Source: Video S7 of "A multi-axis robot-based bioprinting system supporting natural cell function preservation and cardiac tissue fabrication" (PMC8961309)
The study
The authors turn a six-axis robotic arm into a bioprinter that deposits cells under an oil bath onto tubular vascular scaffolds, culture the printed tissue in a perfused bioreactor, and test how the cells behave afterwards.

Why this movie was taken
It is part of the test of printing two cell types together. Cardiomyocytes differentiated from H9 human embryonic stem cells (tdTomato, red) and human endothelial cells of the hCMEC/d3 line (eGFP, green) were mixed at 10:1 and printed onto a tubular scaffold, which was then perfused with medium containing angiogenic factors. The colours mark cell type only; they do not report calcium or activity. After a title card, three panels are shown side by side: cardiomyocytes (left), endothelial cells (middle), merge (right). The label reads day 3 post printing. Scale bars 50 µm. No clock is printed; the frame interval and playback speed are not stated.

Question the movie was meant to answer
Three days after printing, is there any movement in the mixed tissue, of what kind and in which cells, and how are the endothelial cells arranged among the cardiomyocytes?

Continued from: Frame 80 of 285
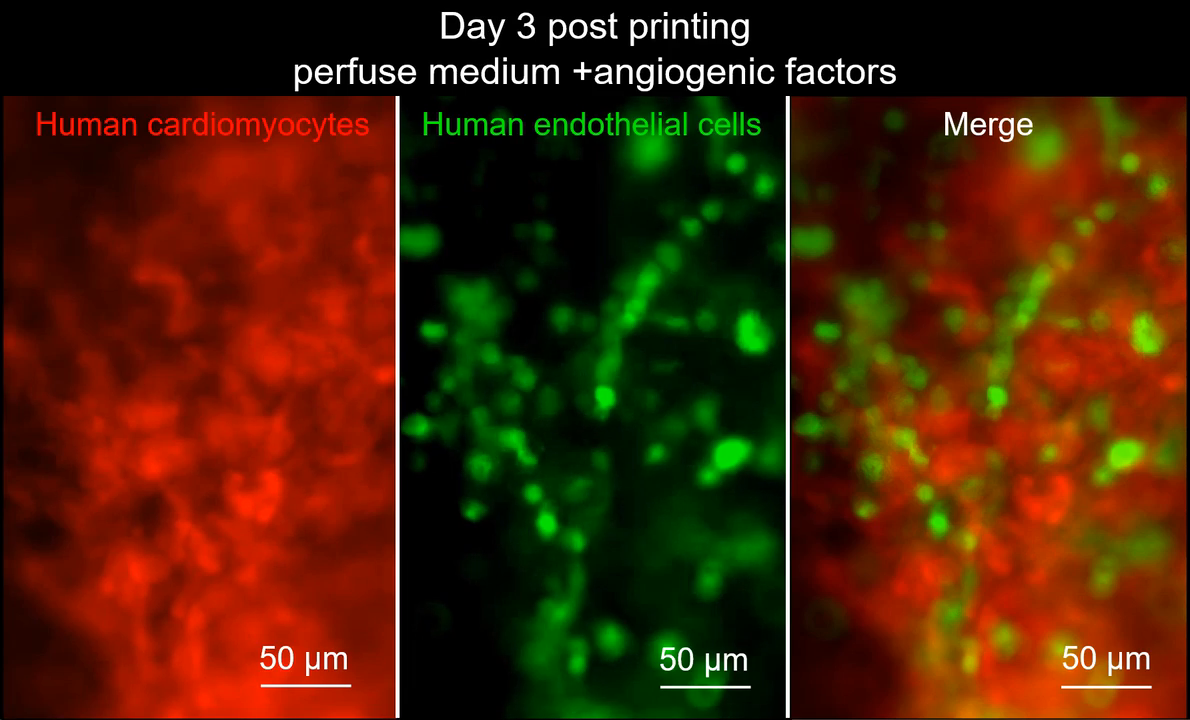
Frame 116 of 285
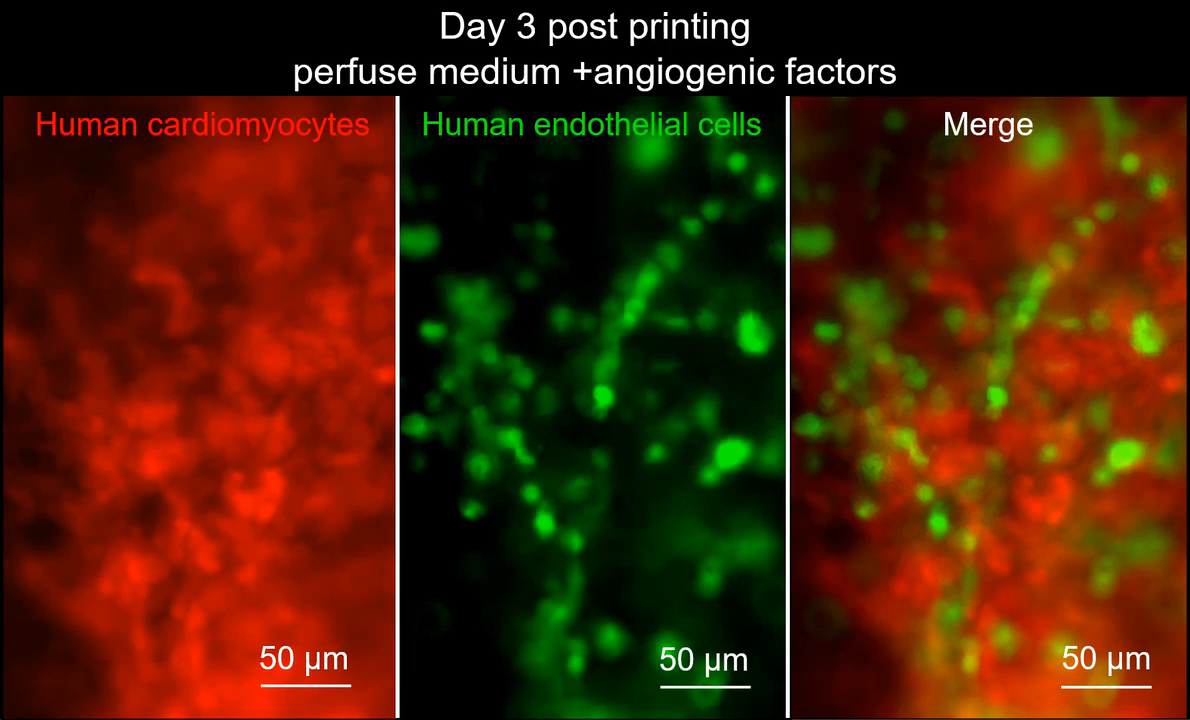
The tissue completes its return stroke. The endothelial row and the small chain below it slide back about 1–1.3 µm and by roughly frame 109 lie within about 0.2 µm of where they sat before the stroke, as elastically tethered cells would. The tdTomato cardiomyocytes have also settled within about 0.3 µm of their starting positions by about frame 95. Stroke and return together make this a beat, and exclude one-way drift or migration.

The rest is short. From about frame 110 cardiomyocytes around the curved bright cluster begin to shift again by 0.2–0.4 µm, and from about frame 113 the far end of the endothelial row and the large bright clusters move 0.5–0.8 µm, while the row's near end has not yet moved. A second beat is therefore starting, perhaps a few frames earlier on one side of the field. In other cardiomyocyte sheets beating spontaneously, contraction can begin at several sites (PMC7511828), so the staggered start need not mean weak coupling.

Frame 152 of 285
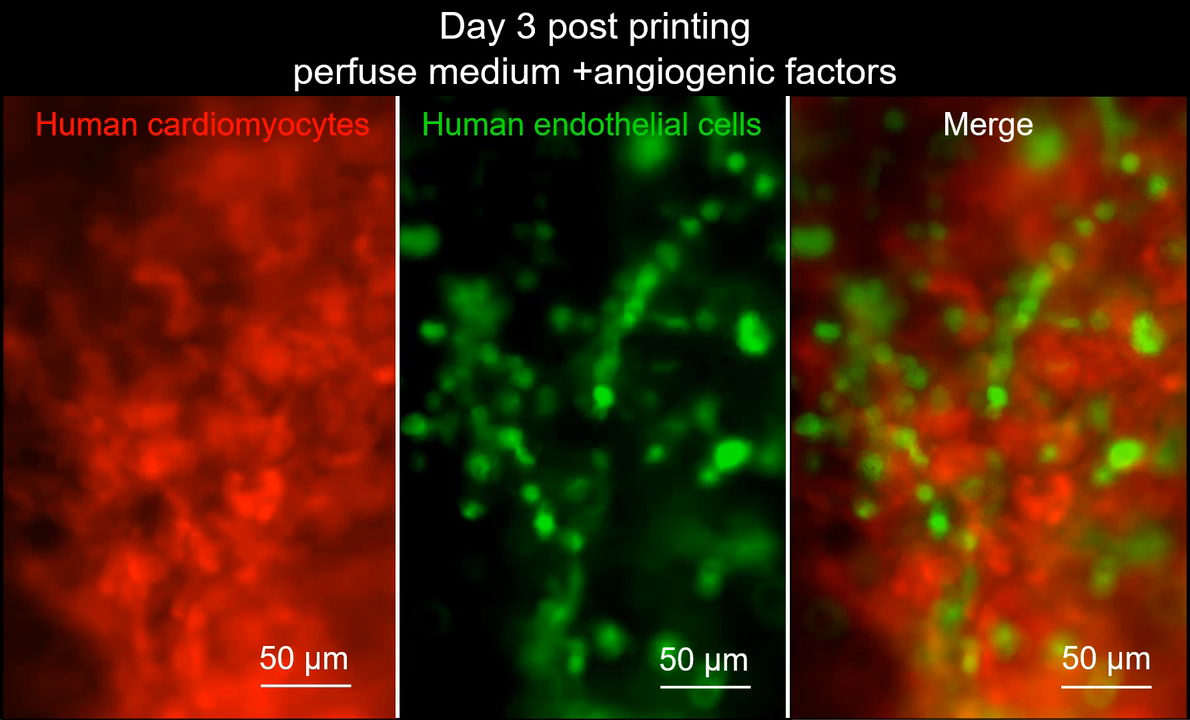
The tissue goes through a second full beat. The tdTomato cardiomyocytes below the dark gap swing about 1 µm toward the curved bright cluster by about frame 121, hold until about 130 and relax over the next 20 frames or so. The endothelial row and the small chain below it jump 1.1–1.3 µm toward the large bright clusters at about frame 117, stay out until about 126 and ease back to rest by about 150. The fast stroke and slower return fit calcium entering quickly and being pumped away slowly; a smooth sway would be more even.

The same cells move in the same directions as in the first beat, so the pull follows a fixed mechanical pattern: central cells travel furthest, those at the dim margin hardly at all, and the gap between the row and the bright clusters shortens by about 1 µm. Because most of the field takes part within a few frames, the cardiomyocytes are probably electrically coupled, though no electrical signal is recorded. The endothelial cells keep their neighbours and gaps throughout.

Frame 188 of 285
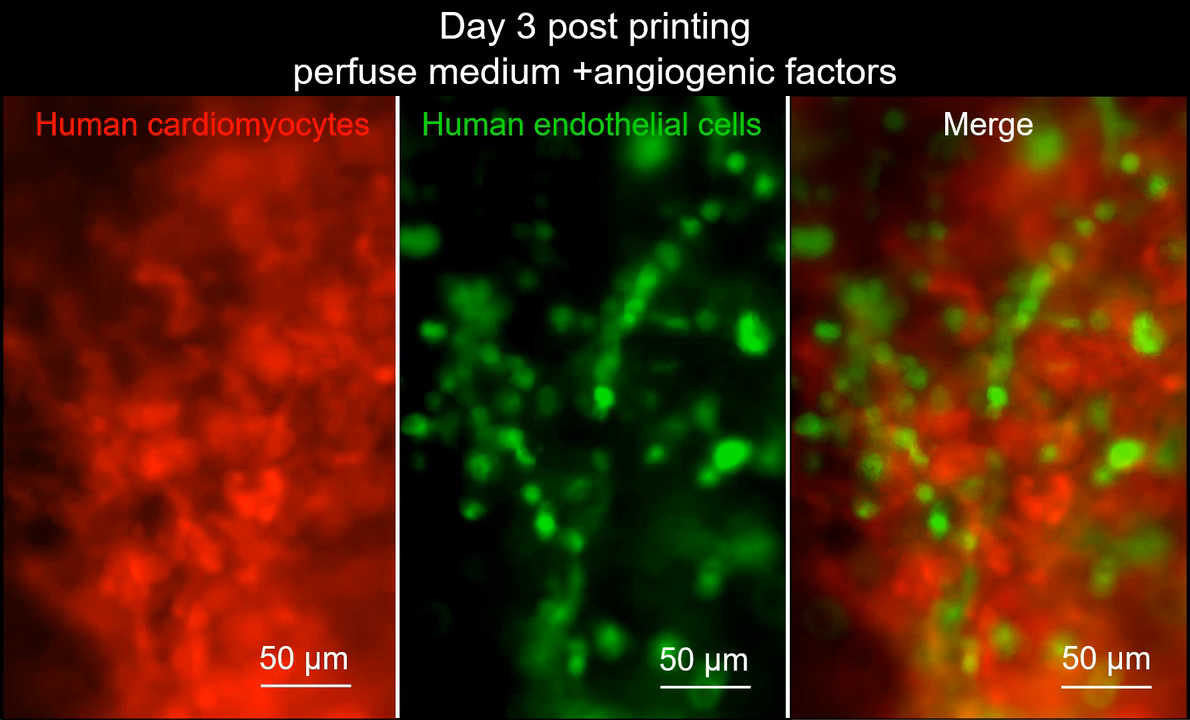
The tissue beats a third time. The endothelial row and the small chain below it make their stroke at about frame 163, stay 1.1–1.3 µm out, then relax for most of the way by the end. The tdTomato cardiomyocytes start at about 168–173, reach about 1 µm toward the curved bright cluster by 180, and are still contracted at the end.

The two views have drifted relative to each other: cardiomyocytes moved first in the first beat, both moved nearly together in the second, and the endothelial cells move first now. Successive strokes come about every 60 frames in the cardiomyocyte view and about every 47 in the endothelial view. Passive cells embedded in a beating sheet cannot run at their own rate, so the two recordings were probably made at different times or played at different speeds. Each view shows its own repeated beat, but the timing between cell types cannot be read. Similar direction and size of movement in comparable parts of the sheet still favour endothelial cells being carried by the muscle.

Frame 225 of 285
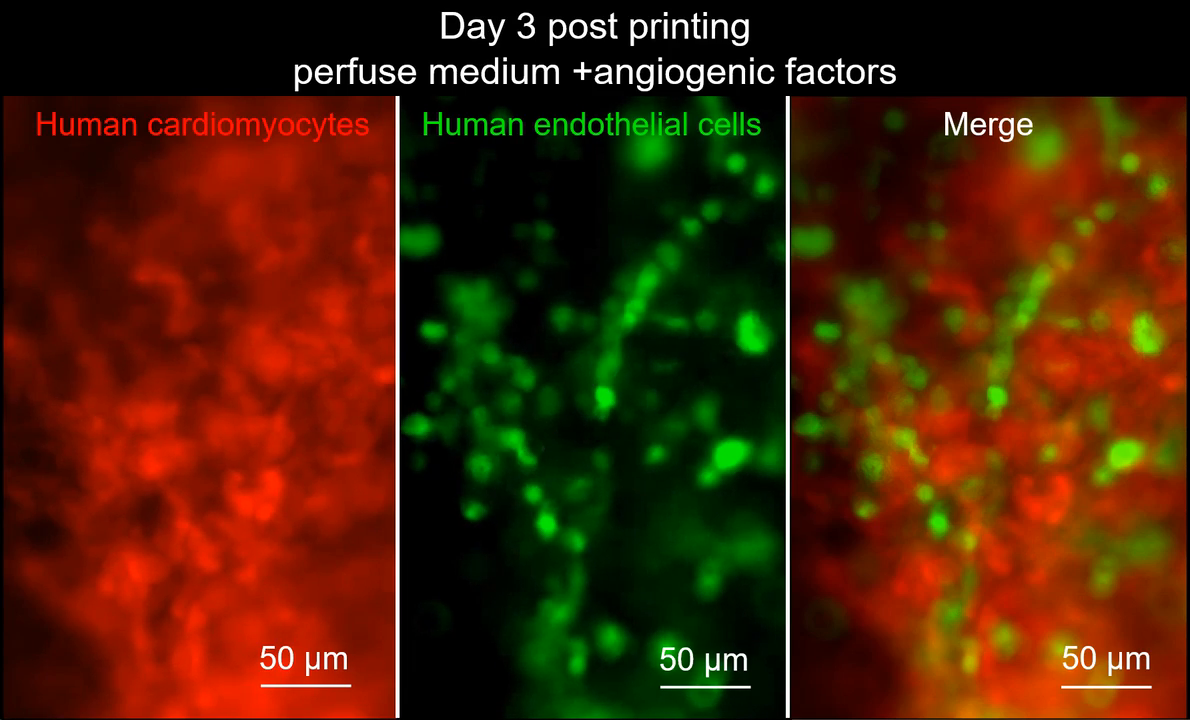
The cardiomyocytes relax from their third beat while the endothelial view goes on to a fourth. The tdTomato cells below the dark gap slide back about 1.1 µm between about frames 190 and 222, a much slower movement than the stroke that displaced them, and reach rest. That long tail fits gradual calcium removal and elastic recoil of the matrix.

The endothelial row and the small chain below it first finish relaxing, rest at about frame 208, then make another stroke from 210–212 that carries them about 1.2 µm toward the large bright clusters by 216. By the end they have begun to come back but are still partly displaced. The clusters join in, moving about 1 µm along the tissue toward the row's far end, so they are part of the beating sheet and not fixed anchors. The rows keep their gaps and neighbours, as expected of cells carried by contracting muscle without migrating.

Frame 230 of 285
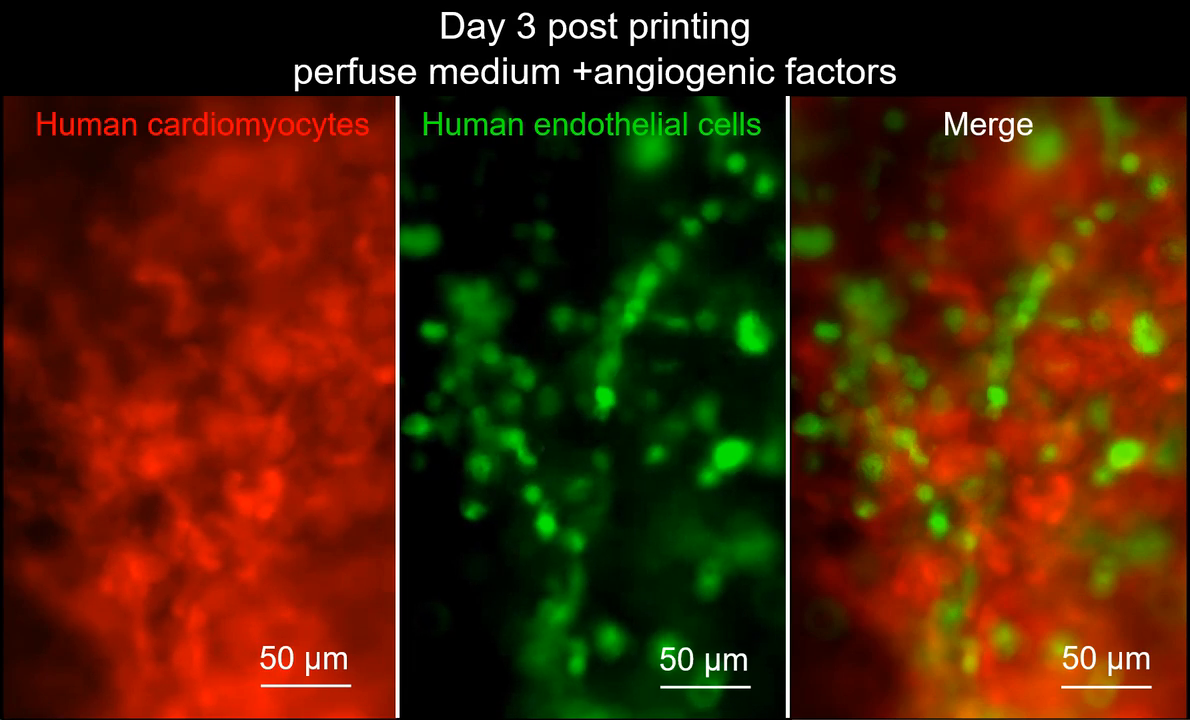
The cardiomyocytes begin another stroke. Cells in the lower part of the tdTomato mass shift by about 0.8 µm and the curved bright cluster by about 0.3 µm, while cells near the dark gap have moved only about 0.2 µm. The pull thus seems to start in one part of the sheet a few frames before it reaches the rest, either because excitation spreads or because contracting cells first take up slack in softer matrix; the images cannot tell these apart.

The endothelial view is at the other end of its cycle. The small chain eases back about 0.4 µm toward rest, and the long row holds still partly displaced. These opposite phases again show that the two views are not synchronised, so they do not mean that endothelial cells relax while their muscle neighbours contract.

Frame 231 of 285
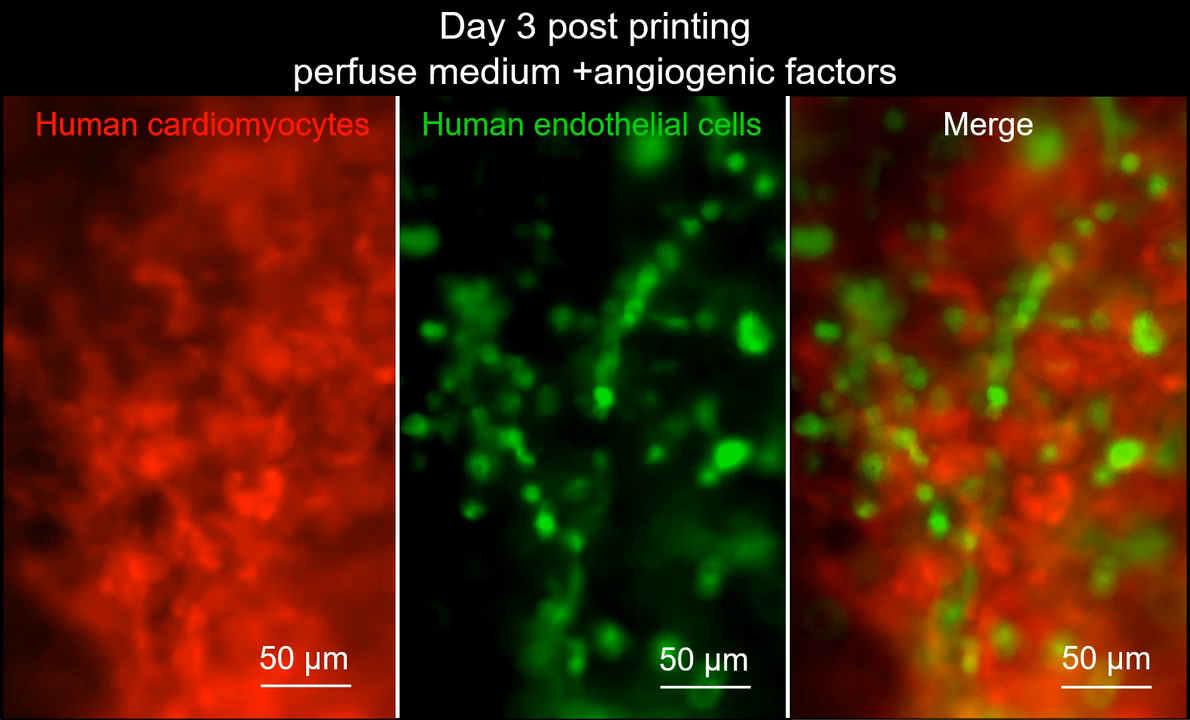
The endothelial network returns toward rest. The long row and the small chain below it step back about 0.4–0.6 µm, away from the large bright clusters, reversing most of what remained of their last stroke, and the upper cluster steps back by about 0.4 µm. This is relaxation, the elastic recoil of tethered cells once the pull fades. The whole eGFP view dims in the same frame, so video compression has probably released several frames of slow return at once, and the apparent speed is not that of the tissue.

The tdTomato cardiomyocytes move by no more than about 0.1 µm in this step, still early in their own stroke.

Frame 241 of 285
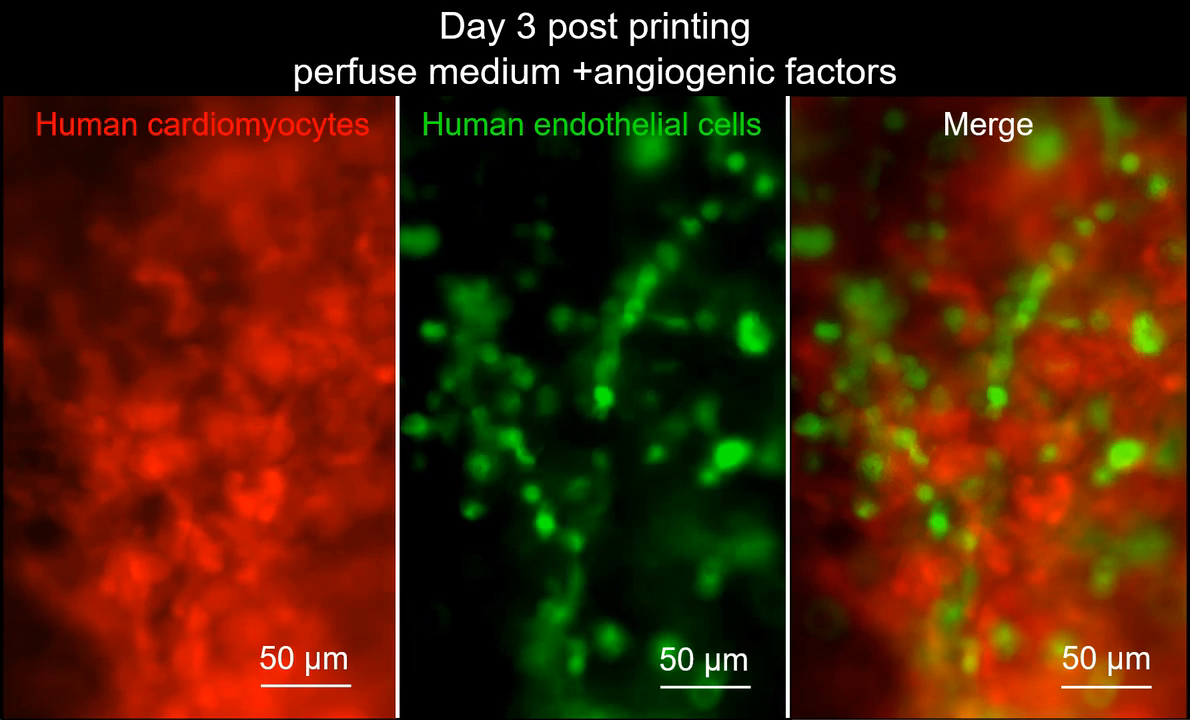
The cardiomyocytes complete their fourth stroke. The tdTomato cells around and below the dark gap move 1–1.2 µm toward the curved bright cluster, mostly by frame 240, and hold there, while the cluster itself shifts by about 0.4 µm. The distance between them shortens by about 0.6 µm over about 45 µm, a local strain of roughly 1%, while the cells at the dim margin move by less than 0.4 µm and the tissue on that side stretches. Neighbouring cells closing on each other in one place and being stretched in another fits muscle pulling against a poorly moving edge better than a push from flow on the whole field.

Such small strain is plausible for young cardiomyocytes, whose sarcomeres are typically few and poorly aligned, working against a stiff scaffold, though neither is seen here. The eGFP endothelial cells are close to rest in their separate cycle and creep back by no more than about 0.2 µm, keeping their neighbours and gaps.

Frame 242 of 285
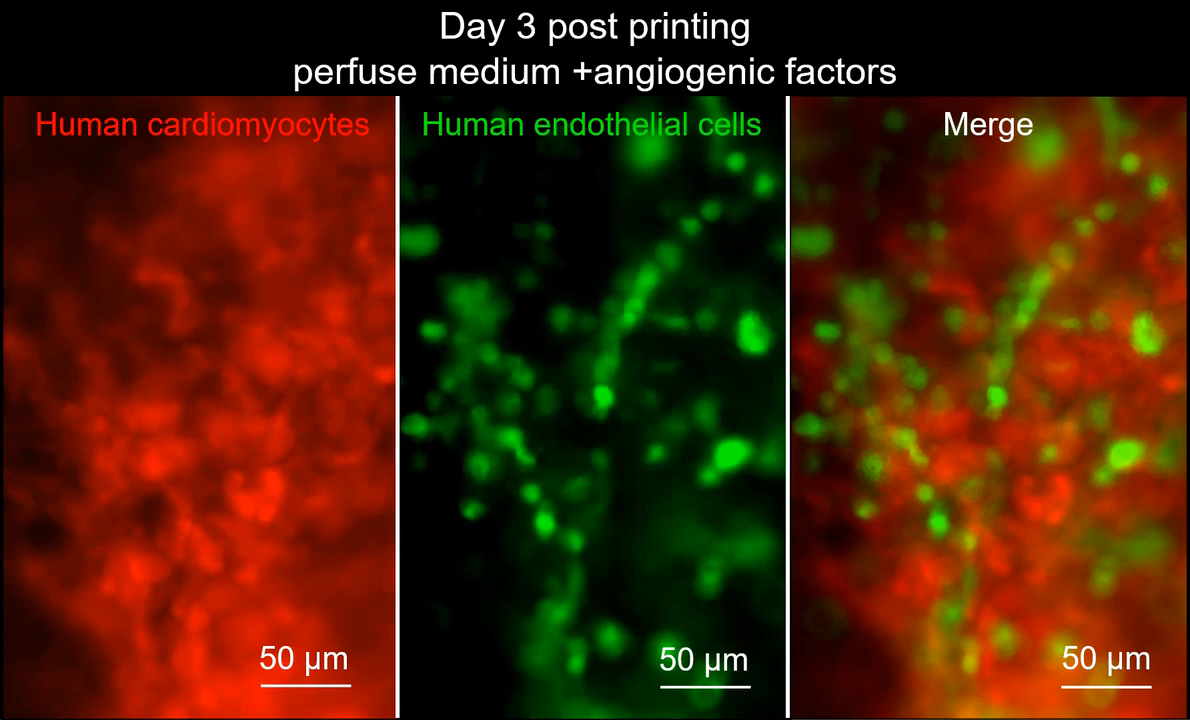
The cardiomyocytes hold their contraction across this single frame step. The tdTomato cells around the dark gap stay about 1 µm from their resting positions, without slipping back, as they did for several frames at the top of earlier strokes. Sustained shortening of this kind fits myosin still engaged while calcium remains high.

The eGFP row and the small chain below it settle another 0.2 µm and are now essentially at rest; the large bright clusters step about 0.3 µm. The whole eGFP view brightens in the same frame, so these small jumps are probably delayed by video compression, with no new event in the cells.

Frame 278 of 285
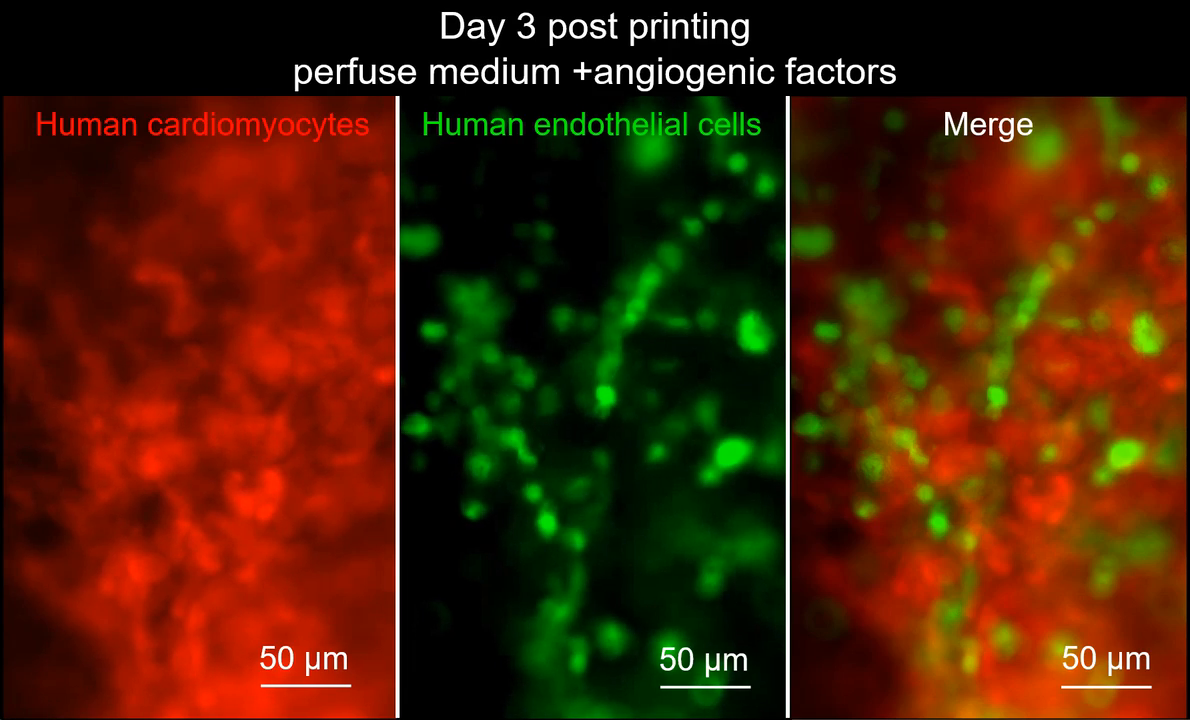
The cardiomyocytes relax from their fourth beat, and the endothelial view shows a fifth. From about frame 250 the tdTomato cells around the dark gap slide back about 1 µm, reaching rest by about 276. The return is again slower than the stroke, as gradual calcium removal and matrix recoil would give.

The endothelial cells rest until about frame 270. Then the whole long row and the small chain below it move about 1.3 µm toward the large bright clusters within a few frames, its far end and the clusters perhaps starting first. The clusters move 0.8–1.1 µm in their own direction, toward the row's far end. This pause since the previous endothelial stroke, about 60 frames, is longer than the earlier ones of 46–49, so the rhythm is repeated but not perfectly regular, as is common in immature cardiomyocytes. The merge, being a still, carries no information on movement. The cells keep their neighbours as partial rows and scattered singles, so this is passive transport by the beating tissue and not migration.

